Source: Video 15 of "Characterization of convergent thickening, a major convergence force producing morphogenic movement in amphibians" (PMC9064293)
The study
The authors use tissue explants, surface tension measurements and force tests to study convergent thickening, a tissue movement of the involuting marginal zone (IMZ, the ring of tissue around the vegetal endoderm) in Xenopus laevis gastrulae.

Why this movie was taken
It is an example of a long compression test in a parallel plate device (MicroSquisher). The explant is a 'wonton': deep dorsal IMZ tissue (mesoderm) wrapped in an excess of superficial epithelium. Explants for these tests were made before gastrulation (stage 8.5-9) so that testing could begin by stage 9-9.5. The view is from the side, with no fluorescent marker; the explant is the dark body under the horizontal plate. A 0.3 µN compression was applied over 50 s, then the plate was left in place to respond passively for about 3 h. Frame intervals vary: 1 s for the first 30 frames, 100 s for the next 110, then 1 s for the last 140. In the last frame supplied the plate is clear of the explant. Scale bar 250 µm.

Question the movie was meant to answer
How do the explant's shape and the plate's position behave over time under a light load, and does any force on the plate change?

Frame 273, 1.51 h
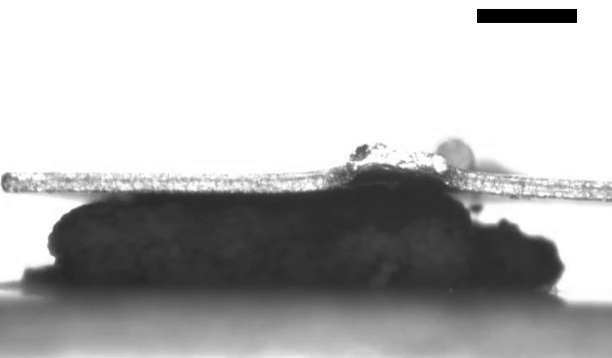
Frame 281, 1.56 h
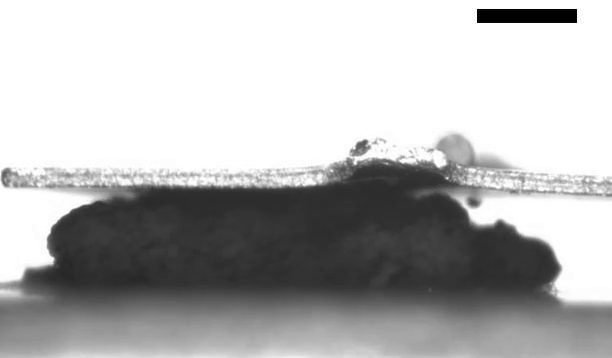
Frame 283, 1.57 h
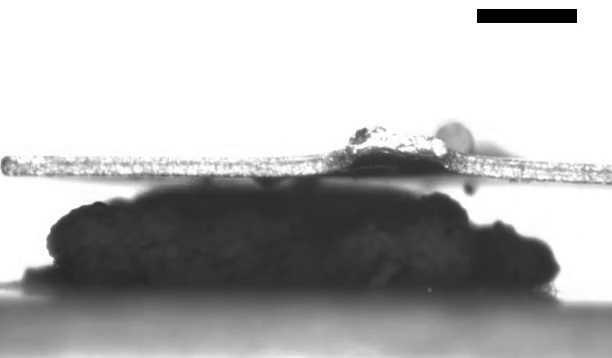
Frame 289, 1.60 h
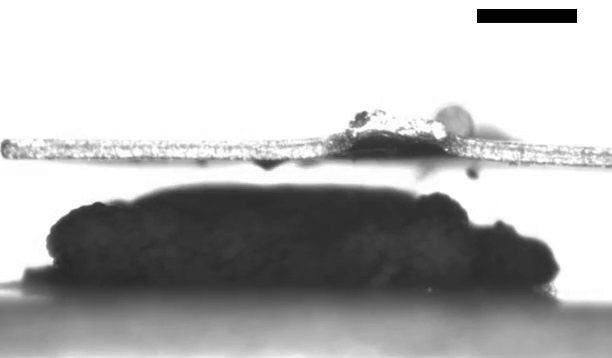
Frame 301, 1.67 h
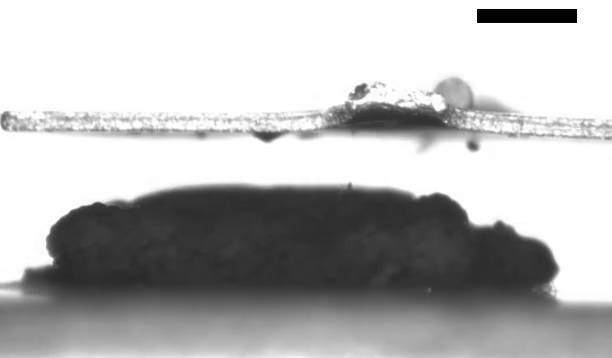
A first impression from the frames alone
The middle rebounds past its starting height, as if the tissue had stored thickening that the plate held back. Seen: under load the thickness of the middle only returned to about its starting value. Once the plate left, the middle rose about 15 µm within seconds and about 15 µm more over two minutes, ending about 11% taller than at the start. This total is larger than the 15-20 µm dent made at loading, so it is not just recovery of that dent. Inference: during about 3 h of load the tissue developed a thicker preferred shape that the plate blocked, and it held the difference as recoverable strain. If so, the plate position during the hold underestimates convergent thickening. An ideal liquid governed only by surface tension would not rebound this far within seconds to two minutes.

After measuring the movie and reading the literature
Squeezed frog tissue springs up when released
In the one explant filmed, frog embryo tissue that had pushed against a light plate for about three hours rose roughly another 25 micrometres in its middle within about two minutes of the plate lifting, probably in large part because it had been held squeezed by the force it built up, though that cause was not tested.

A parcel of dorsal mesoderm wrapped in epithelium was pressed lightly and left to push back. Did it rise further than simple recovery when the plate lifted, and had it been storing thickening? Only one explant was filmed being released, and the tests that would settle the cause (short holds, animal cap wontons under the plate, myosin inhibition, a second view) cannot be run here.

The rise is real. Frames are duplicated, so the last stretch is about 139 s. The middle rose about 14 µm within seconds, slipped back about 4 µm, then climbed 16.5 µm with nothing touching it. The net 26-29 µm exceeds the 10 µm dent made there. It is local: 15 of 24 columns across the explant ended above their start and 9 below, the ends being lower.

The first account needs correcting. The middle had already risen 8-15 µm above its start while under the plate, so about 15 of the final 41 µm came before release.

The simplest explanation is recoil. The plate is a spring gauge, and its position follows the published force curve for this explant, as it must. The tissue's push had grown from about 0.17 to 0.9 µN. Removing that load gave about 30 µm per µN, no more than the dent per µN at loading, so the size needs no special mechanism. It is also less than linear scaling predicts.

The slow phase is less certain. It was far faster than any movement during the hold and faster than free rounding in Video 13, though that reading is coarse. A ventral aggregate in Video 14, just freed from a cover glass, rose at the same rate. That could be recoil too, or active rounding; the two cannot be separated. Animal cap in that movie did not rise at first but later rose much more. The plate stuck and pulled, and the fall-back of 3-4.5 µm suggests a small share. The side-view area grew 3.3% with little narrowing, so regained crown, narrowing out of view or swelling may inflate the height.

The paper plots this explant's force, and shows a different explant recovering a third of its dent after a three-minute hold without passing its start. The overshoot is not in the passages I read. The nearest known work, from the same group, shows marginal zone explants under tension storing elastic energy and recoiling within five seconds. What remains new is one example along the thickening axis. That plate position understates thickening is inherent in a force gauge and no fault in the published claim.

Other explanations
1) Active rounding by surface or interfacial tension once free: 20% as main cause; could supply much of the slow phase. For: Video 14 ventral aggregate rose 21-27 µm in 3 min and 54-59 µm in 9 min after cover-glass removal, 0.10-0.15 µm/s, matching the mean slow rate here (0.13 µm/s). That movie may itself include recoil. Against: the dorsal wonton in Video 13 rose about 35 µm in 15 min (0.04 µm/s), a coarse single-threshold reading; the rise here decelerates; the 14 µm jump in 3 s is too fast.
2) Adhesive pull: seen at frames 281-283. Fall-back after detachment was 3-4.5 µm, then 16 µm of rise with nothing touching. Part of the fast jump; 5-10% as main cause. A pull that relaxes slowly is not excluded.
3) Silhouette effect: a flattened top regaining its crown lifts the visible ridge more than the mean thickness. For: area +3.3%, little narrowing. Not excluded; 20-40% as a material contributor.
4) Swelling or damage: torn surface, spike near x 345. About 5%.
5) Drift or focus: no vertical shift. Under 2%.
6) Recovery of the loading dent alone: rejected in the middle (26 µm against 10 µm).

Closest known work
Nearest: PMC5896886 (opened; same group, 2018). Xenopus marginal zone explants converging against a probe store elastic energy; easing tension gives recoil within 5 s, fractional recoil 41% in the first force phase and 28% in the plateau; freshly cut explants converge 600 %/h in the first 3 min. Same: tissue working against resistance holds recoverable strain. Left as new: the compression/thickening axis after a 3 h hold, with height passing the start, in one explant.
PMC3011006 (opened): Xenopus gastrula tissue under micro-aspiration fits a power-law viscoelastic model in suction and release, roughly linear in stress. Differs: minutes of passive load.
PMC9064293 (source, opened): force trace and short-hold partial rebound.
PMC11061759 (not opened; listed): spheroid compression and viscoelastic analysis.

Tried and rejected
Drift and the printed clock checked. Adhesion alone: only 3-4.5 µm falls back.

Active rounding alone: Video 13 is about six times slower than the early slow phase, but its heights have 5 µm steps, use one threshold, and flatten after 45 min although the explant visibly keeps rising, probably from cropping. Video 14 gives a rate equal to the slow phase, so this rival was NOT rejected.

Video 14 as a control (1 ventral and 1 animal cap aggregate): ventral rose 21-27 µm in 3 min, animal cap -7 to -1 µm, across four thresholds. Against its use: prior load and delay are unknown, these are deep cells only, ventral height fell back to +24 to +32 µm by 2 h while animal cap rose 114-126 µm, and 3 min sampling cannot resolve recoil.

Discarded: 'highest bin' heights under load (glue blob); columns x 330-450 at lift-off, whose 6-63 µm apparent drops reflect glue merging with tissue; automatic animal cap heights in Video 13.

